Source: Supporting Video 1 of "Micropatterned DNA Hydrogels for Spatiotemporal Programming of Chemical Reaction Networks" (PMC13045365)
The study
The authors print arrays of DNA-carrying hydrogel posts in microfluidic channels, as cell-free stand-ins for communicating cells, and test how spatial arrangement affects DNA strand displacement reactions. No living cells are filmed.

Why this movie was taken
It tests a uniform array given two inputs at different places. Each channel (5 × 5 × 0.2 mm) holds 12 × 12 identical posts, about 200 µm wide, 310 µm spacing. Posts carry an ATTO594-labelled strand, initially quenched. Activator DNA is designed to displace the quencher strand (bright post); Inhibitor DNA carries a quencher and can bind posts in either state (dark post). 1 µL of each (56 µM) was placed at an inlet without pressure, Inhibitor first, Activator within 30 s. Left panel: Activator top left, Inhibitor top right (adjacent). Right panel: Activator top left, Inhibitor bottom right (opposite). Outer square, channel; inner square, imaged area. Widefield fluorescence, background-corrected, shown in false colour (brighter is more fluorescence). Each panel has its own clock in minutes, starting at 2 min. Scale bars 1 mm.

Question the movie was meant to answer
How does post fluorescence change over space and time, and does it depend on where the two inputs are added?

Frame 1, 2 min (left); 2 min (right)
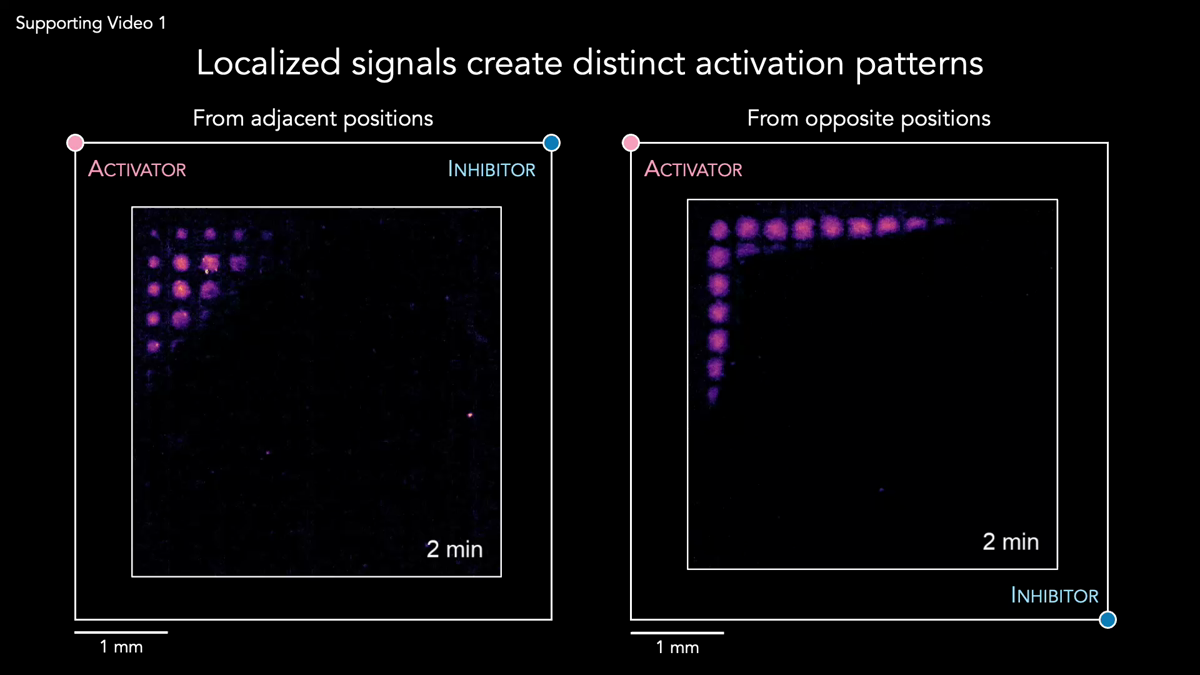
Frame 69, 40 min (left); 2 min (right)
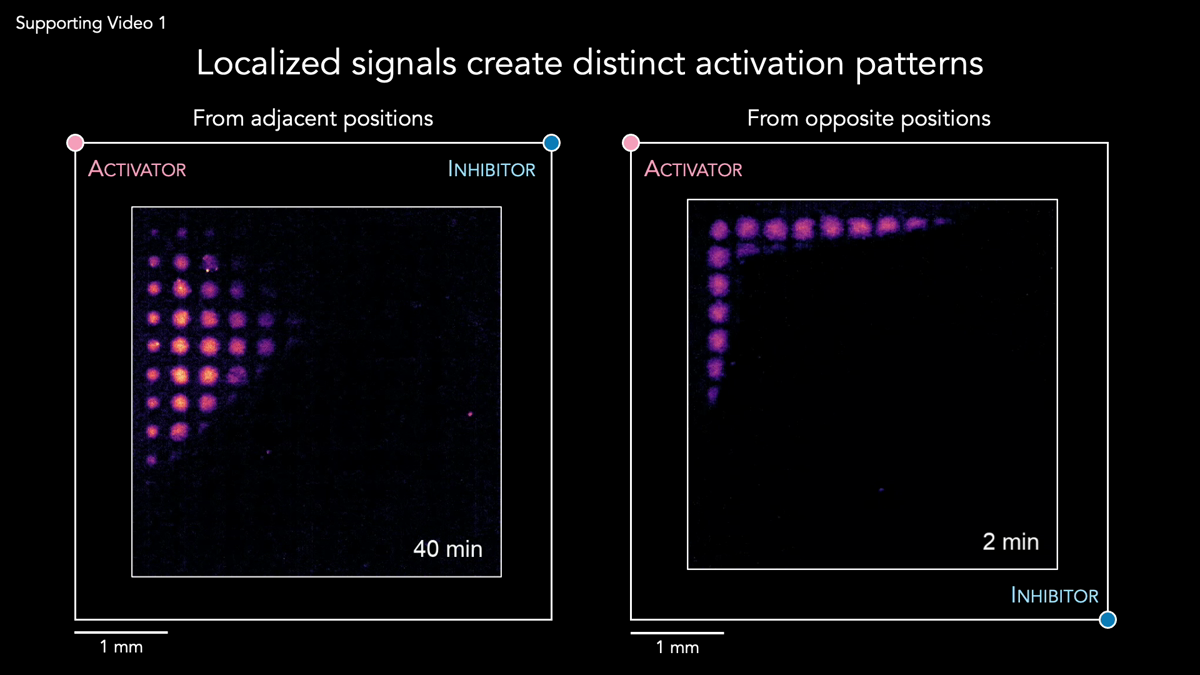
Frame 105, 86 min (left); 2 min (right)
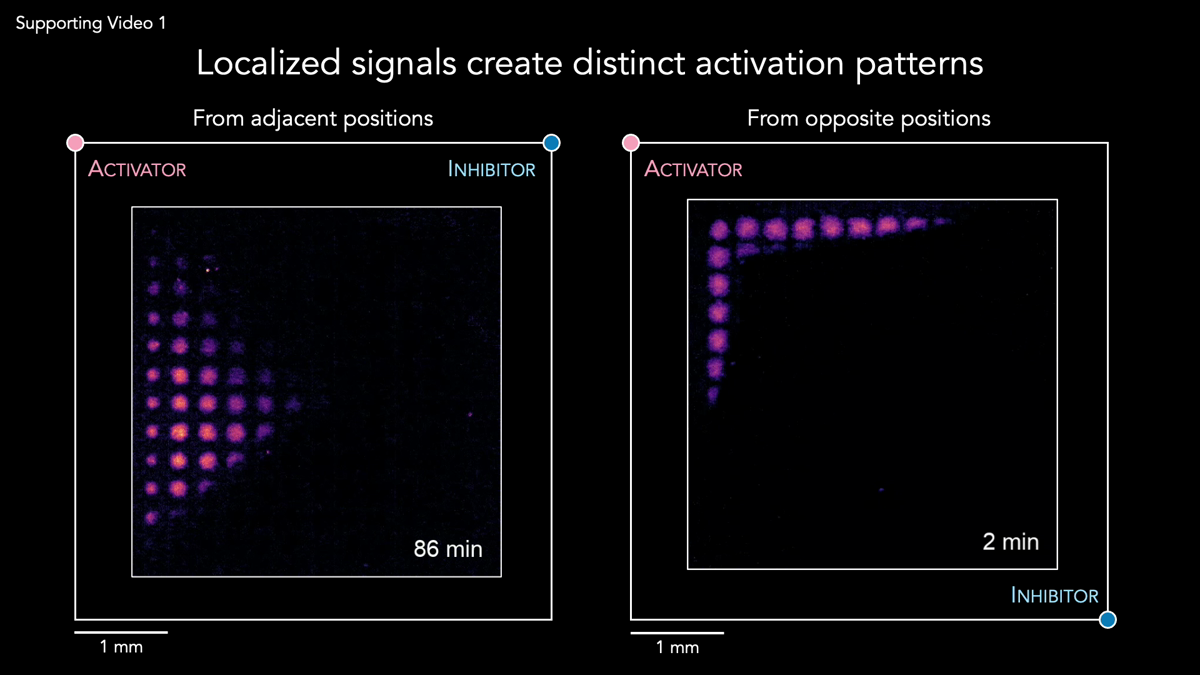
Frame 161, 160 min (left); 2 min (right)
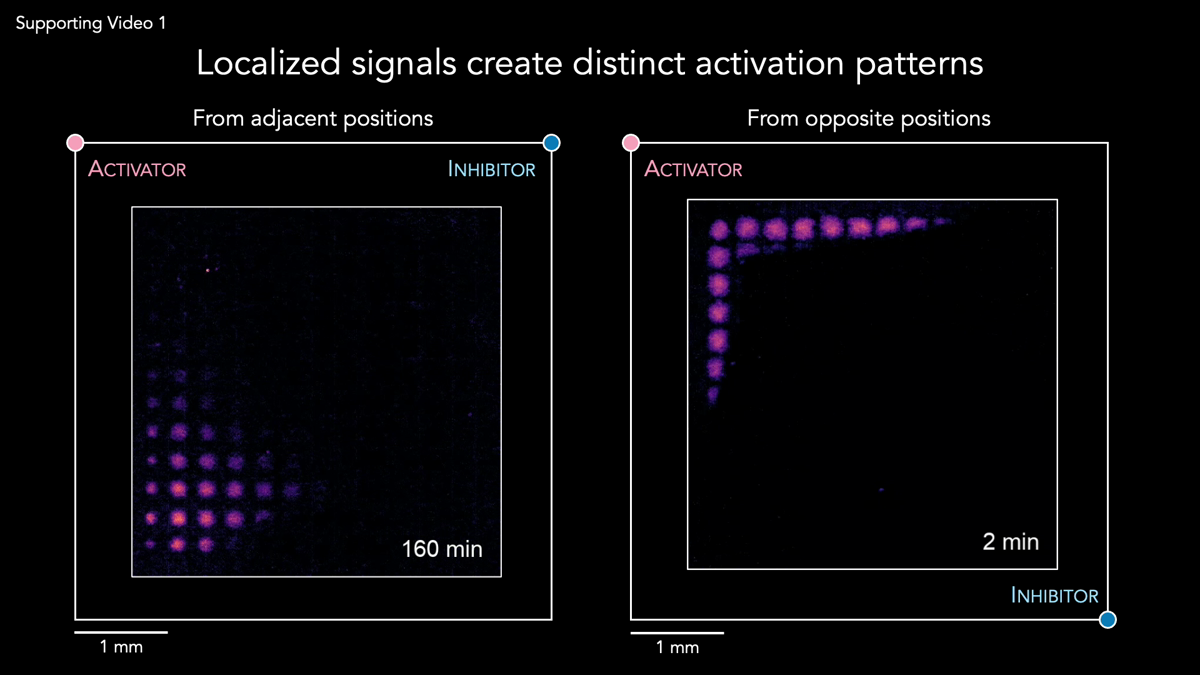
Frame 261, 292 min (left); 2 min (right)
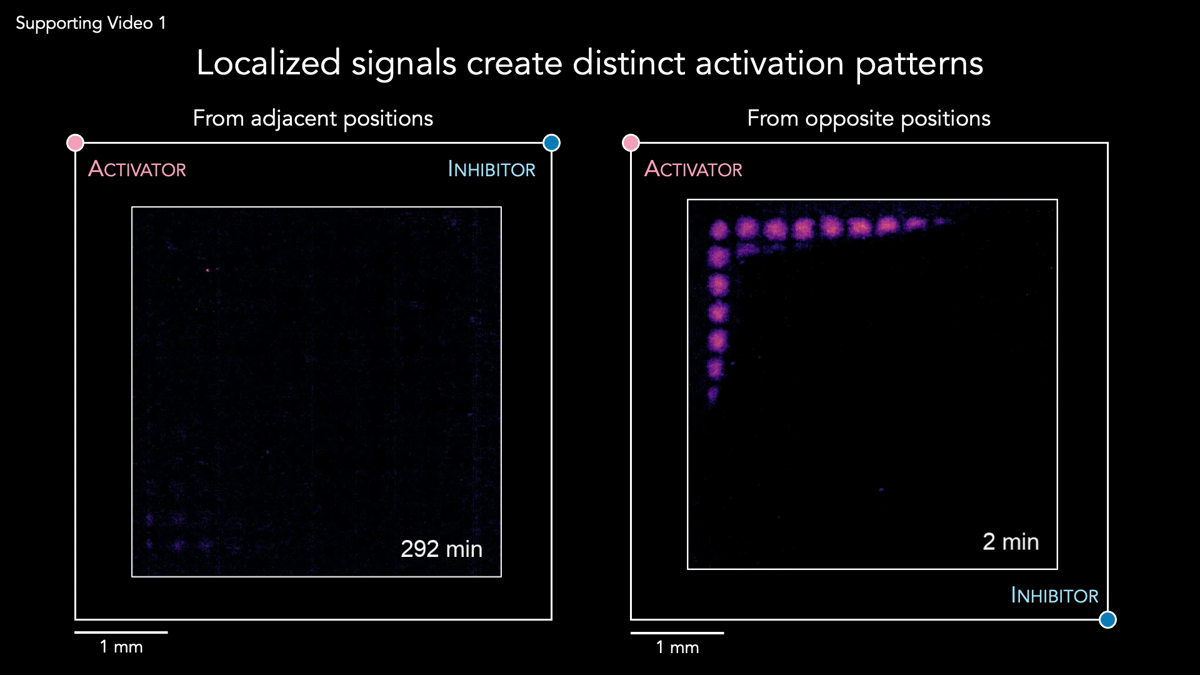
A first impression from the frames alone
Activator's leading edge seems to spread at the same effective rate in both layouts, near the limit for freely diffusing short DNA. Seen: by eye, the opposite front moves inward about 0.9 mm by 28 min, 1.4 mm by 58 min and 1.9 mm by 100 min. The adjacent front moves about 1.2 mm down its edge by 40 min and 1.7-1.9 mm by 86 min. Squared distance over elapsed time is roughly 0.03-0.04 mm²/min in both, without a clear late drop. Inference: if so, placement hardly alters the leading edge, and the layouts differ mainly in where Inhibitor attacks the trailing side. Taken as x²/4t, this is of order 150 µm²/s, high for oligonucleotides also being captured by posts. Capture may therefore be easily saturated by the concentrated source, or weak residual flow may help. The notes describe slowing but do not compare rates.

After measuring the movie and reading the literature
Front spreads alike, but rate is not diffusion
In one channel per layout, the lit region grows roughly with the square root of time at rates that match along the wall and agree within about twofold elsewhere, but it starts millimetres from the inlet at the first frame, so this rate cannot be read as a diffusion coefficient.

The decisive test, an unreactive labelled strand with and without binding sites, cannot be run from these movies, and there is one channel per layout. What follows is a measurement plus a simplified model.

When Activator DNA is placed at a corner, posts light up in an expanding region. The first reader proposed that the leading edge spreads at one effective rate in both layouts, without a late drop, near the limit for free DNA.

The distances reproduce. With clock stamps and a free origin, the wall-side column gives K = 0.053±0.002 mm²/min (adjacent, 6 posts) and 0.051±0.003 (opposite, 6 posts). There is no consistent late drop: one of five adjacent columns slows, and all five inward opposite columns speed up slightly. My earlier finding of late slowing was a clock error and is withdrawn. Against a single rate, K rises to 0.076 across the adjacent array and falls to 0.034 across the opposite one, and the reader combined two origins.

The starting state explains why K/4 is not D. At the first frame 13 and 14 posts are already lit, in a triangle and an L reaching about 3 mm. Diffusion cannot do that in 2 min. One microlitre entered a five-microlitre channel, so loading flow is the likely cause, though it was not filmed.

I simulated the paper's reactions. At its D of 36 µm²/s, point sources leave 29/29 adjacent and 68/68 opposite posts late. So does starting from the observed shape, and so do reactions 10 or 100 times faster. With D=150, 59/68 opposite posts fall within 25%; with D=200, 25/29 adjacent do. Lower capture reduces the D needed. Several results go against the model: no one setting fits both layouts well, my adjacent start lights only 5-8 of 13 initial posts, and simulated edge rates exceed measured ones (0.094 against 0.053). D stays between 52 and 220, so 'near the free limit' cannot be judged. Removing Inhibitor did not alter the modelled front at D=36, in line with the reader's view that it acts behind the edge.

The paper already states that experiment outruns simulation and suggests exposed post tops. My 2D model speaks against that as the main cause; a 3D model was not run. Fig. 2 plots centroids, not fronts. Square-root fronts and placement bias are known. Videos 2 and 3 cannot test this. The result is a useful caution about reading diffusion coefficients from such movies, not a new effect.

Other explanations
1. Paper's explanation, faster reaction at exposed post tops, as main cause of front speed: about 0.1. Against, in my 2D model: k x10 and x100 rescued 0/29 and 0/68 posts. A 3D model was not run. It may still affect brightening behind the front.

2. Residual or density-driven flow after 2 min: about 0.2. For: full-capture fits need D of 109-220, and the model misfits K. Against: near-sqrt(t) growth and a sealed channel. Untested without tracer.

3. One shared transport rate with layout affecting only the trailing side (reader's inference): about 0.35. For: edge K 0.053 and 0.051; no-Inhibitor simulation unchanged at D=36. Against: K spans 0.034-0.076 across usable lines, and equal D gives unequal K by line (D=150: 0.030-0.077), so equal K is weak evidence of equal transport.

4. 'Near the free-diffusion limit': cannot be judged. K/4 is not D; with no capture the model needs D of 52-148, and I found no usable open measured D.

5. Display or clock artefact for the main trend: about 0.05. Edge K in the adjacent layout is 0.045-0.057 over five thresholds, opposite 0.048-0.051 over four. A clock artefact did create my withdrawn late drop.

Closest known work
PMC13045365 (source, opened): reports the fast-versus-simulation mismatch and shows these patterns; differs in attributing it to reactivity and giving no front rates. Nearest paper.

PMC12373509 (passages opened): binding ssDNA entering DNA condensates; contrasts Fickian t^1/2 fronts with linear ones. Same question of front law; different material.

PMC7260366 (passages opened): uneven probe placement at first contact with a hydrogel chip biases binding, since lateral diffusion over mm is slow. Same placement principle; antibodies, no moving front.

PMC6658542 (not opened, search result only): protocell arrays under counter-directional gradients.

Left as new: post-by-post arrival rates in these two channels, and the test that faster reaction alone does not speed the modelled front.

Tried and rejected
My own late-slowing result: withdrawn after clock correction. Opposite edge K of 0.193: invalid, from posts already lit at the start. Medians in checks use only posts lit within the run or cap the missing ones, so they understate delay at low D; a check counts every post. The earlier '12-fold to 3.4-fold' gain from footprint alone is therefore dropped. Fixed-origin x²/t: depends on origin. One sqrt fit for opposite rows and columns 2-4: poor, arms converge. Corner reservoir: no change. In a check, 15 opposite posts never lit because the assumed Inhibitor region was too large; it was redrawn. Two literature searches for measured oligonucleotide D found nothing usable.

